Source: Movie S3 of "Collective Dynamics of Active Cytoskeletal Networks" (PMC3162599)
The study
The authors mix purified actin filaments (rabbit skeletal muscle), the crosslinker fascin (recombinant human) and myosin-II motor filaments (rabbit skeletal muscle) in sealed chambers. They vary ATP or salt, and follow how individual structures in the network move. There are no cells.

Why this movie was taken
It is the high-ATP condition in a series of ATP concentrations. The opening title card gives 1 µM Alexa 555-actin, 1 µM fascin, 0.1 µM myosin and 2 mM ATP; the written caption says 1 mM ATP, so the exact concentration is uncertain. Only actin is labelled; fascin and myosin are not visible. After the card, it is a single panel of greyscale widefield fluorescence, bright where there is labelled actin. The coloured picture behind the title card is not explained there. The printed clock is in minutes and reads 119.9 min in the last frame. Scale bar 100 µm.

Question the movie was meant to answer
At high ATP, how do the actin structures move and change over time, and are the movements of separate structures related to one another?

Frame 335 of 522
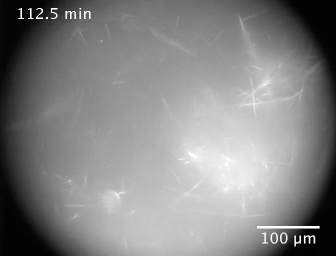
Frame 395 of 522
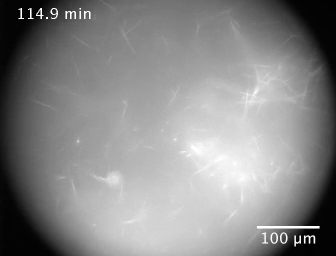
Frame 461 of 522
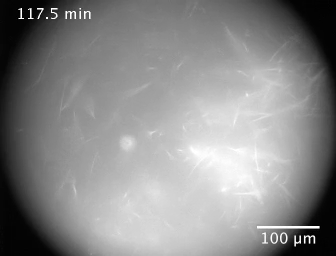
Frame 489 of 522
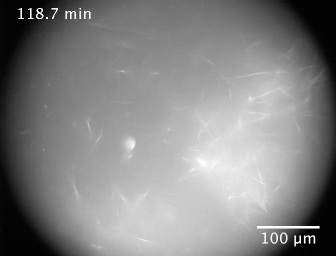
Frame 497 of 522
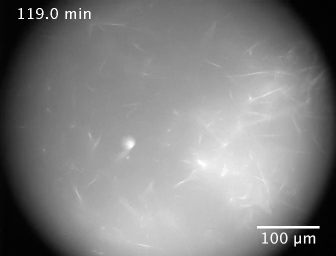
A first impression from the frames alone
The round body moves repeatedly and reversibly in depth, so it could report out-of-plane forces. Seen: the body alternates between compact and disc-like many times: disc at 112.5, partly sharp at 112.8, disc at 113.4, bright and compact at 114.0, disc from 114.6 to 115.8, ball at 116.3, softer at 117.5, ball from 118.1 to 119.0, disc from 119.1 to the end, still slightly larger at 119.9 min. Neighbouring bundles stay sharp through several switches. Established: a compact object out of focus in widefield appears as a disc whose size grows with distance from focus. Inference: the body returns to the focal plane rather than simply sinking, which suggests alternating pulls, an elastic tether or up-and-down flow. The notes treat the depth changes singly, and the repeated returns are unexplained.

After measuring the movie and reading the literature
Actin clump repeatedly moves in and out of focus
In one movie of a motor-driven actin mixture, a single compact actin clump blurred into a disc and sharpened again six times in about six and a half minutes while bundles beside it stayed sharp, so the clump itself was most likely moving up and down, although how far and what drove it cannot be read from this movie.

What cannot be tested comes first: there is no z-stack, no tracer bead, no assigned lens and no visible myosin. Depth in micrometres, force and cause are therefore open, and everything rests on one body in one movie.

The bright star at the bottom of the field becomes a round actin clump that does alternate between ball and disc. A soft-disc fit to every distinct frame gives an apparent radius swinging between about 6-11 and 12-18 µm, with six disc-to-compact returns from frame 336 to 492 and a last jump to a disc at 498-499. One return (394) is only partial. The first reader missed two swings, near 394 and 484.

Movement through focus is the best reading. Integrated light differs by 14% while centre contrast falls threefold, and discs are flat-topped. The stage did not do it: at 14 of 14 of the largest steps, nearby structures kept 0.87-1.14 of their sharpness, whereas a simulated 5 px defocus halves it. A bundle beside the clump stays sharp while the clump blurs, sharpens and blurs again. Repeated returns exclude one-way sinking. Real swelling remains possible but unlikely.

What moves it is inference. Radius steps go with the clump's own sideways steps (r=0.53), not with neighbour speed (0.14), and neighbours do not share its direction (0.08, 0.20). Strands are attached to it. In one return (frames 466-474) a sharp bundle runs in from 32 to 14 µm as the clump refocuses. In a second, a bundle already touching merges with it; in the other four no clear inward run is seen. So pulls by bundles are plausible, about 0.55, but not a rule. Reordered steps rarely stay in so small a range (0.4%) or turn so often (0.8%; 3% in blocks). Radius is unsigned and has a floor, so this suggests confinement without showing a tether.

The phrase 'could report out-of-plane forces' is not supported here. The scale bar points to NA 1.3, the disc profile to a narrow cone like NA 0.2, and the depths implied differ about thirtyfold.

The paper tracks in two dimensions and says only that structures may 'move out of focus'; Figures 1-4 do not show this body. The same group later tracked related clusters in three dimensions with stop-and-go motion. What is left as new is one clump's repeated return in depth, without its neighbours. A z-stack movie at high ATP with beads would decide cause and distance.

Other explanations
1. Stage or focus drift: about 0.02. Against: sharpness at 14 of 14 steps and registration, sharp bundle beside the blurred body.

2. True swelling and compaction, or reshaping, at fixed depth: about 0.05. For: near-constant flux also allows it; one-sided bright edges in 342-372. Against: radius 10.5 to 15.7 µm in one 2.4 s step (498-499) ending in a flat-topped disc; a swollen ball would look domed. Not closable without a stack.

3. Two bodies confused by the tracker: about 0.03, mainly frames 331-361; from 361 on it is continuous by eye.

4. As cause: local flow along the axis, about 0.2. Passive one-way sinking is excluded by the returns. Against a broad flow: neighbours do not share the body's sideways steps. Flow along depth alone cannot be tested.

5. As cause: the body swings or pivots on attached strands while the network moves, about 0.2; would also link sideways and depth steps (r=0.53).

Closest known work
Nearest opened: PMC3388086 (passages), same laboratory: fascin or cortexillin plus myosin-II clusters tracked in three dimensions from confocal stacks, stop-and-go and superdiffusive. Same: active clusters move in 3D. Different: 3 µM actin, higher magnification. Left as new: repeated return in depth of one clump, at high ATP, without its neighbours; not in the passages I read.
PMC3162599 (opened): same sample, 2D only.
PMC6018151 (abstract opening only): buckling of contractile actomyosin sheets.
PMC7295813 (abstract opening only): actomyosin tug-of-war positioning clusters in extract droplets.
PMC4709586 (abstract opening only): irregular repeated deformation of an actomyosin droplet boundary.
Reference 7 of the source was not found in the open collection.

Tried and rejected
Depth calibration failed. The 1.613 µm pixel equals 4 x 6.45 / 16 µm, i.e. 40x NA 1.3 with 0.4x mount and 4x4 binning (inference), but the disc profile fits a narrow light cone (rms 0.4-0.6 for tan 0.15; 3.6-4.4 for tan 4.7), as NA 0.2 would give. A 16 µm disc would mean about 3 or about 100 µm of depth, so no distance, speed or force is claimed.
Bundle pulls as a rule: checked in all 6 returns; a clear inward run in only 1.
First neighbour-motion measure (phase correlation) gave near-zero motion and was replaced by validated patch matching.
Side of focus unresolved: dark centre near 460-484, not near 400, only a hint.
Periodicity and preferred depth not found.
Automatic bundle tracking locks onto the body from about 475; only 466-474 used.
Frame 498 has a whole-field brightening of about 2%, without shift.

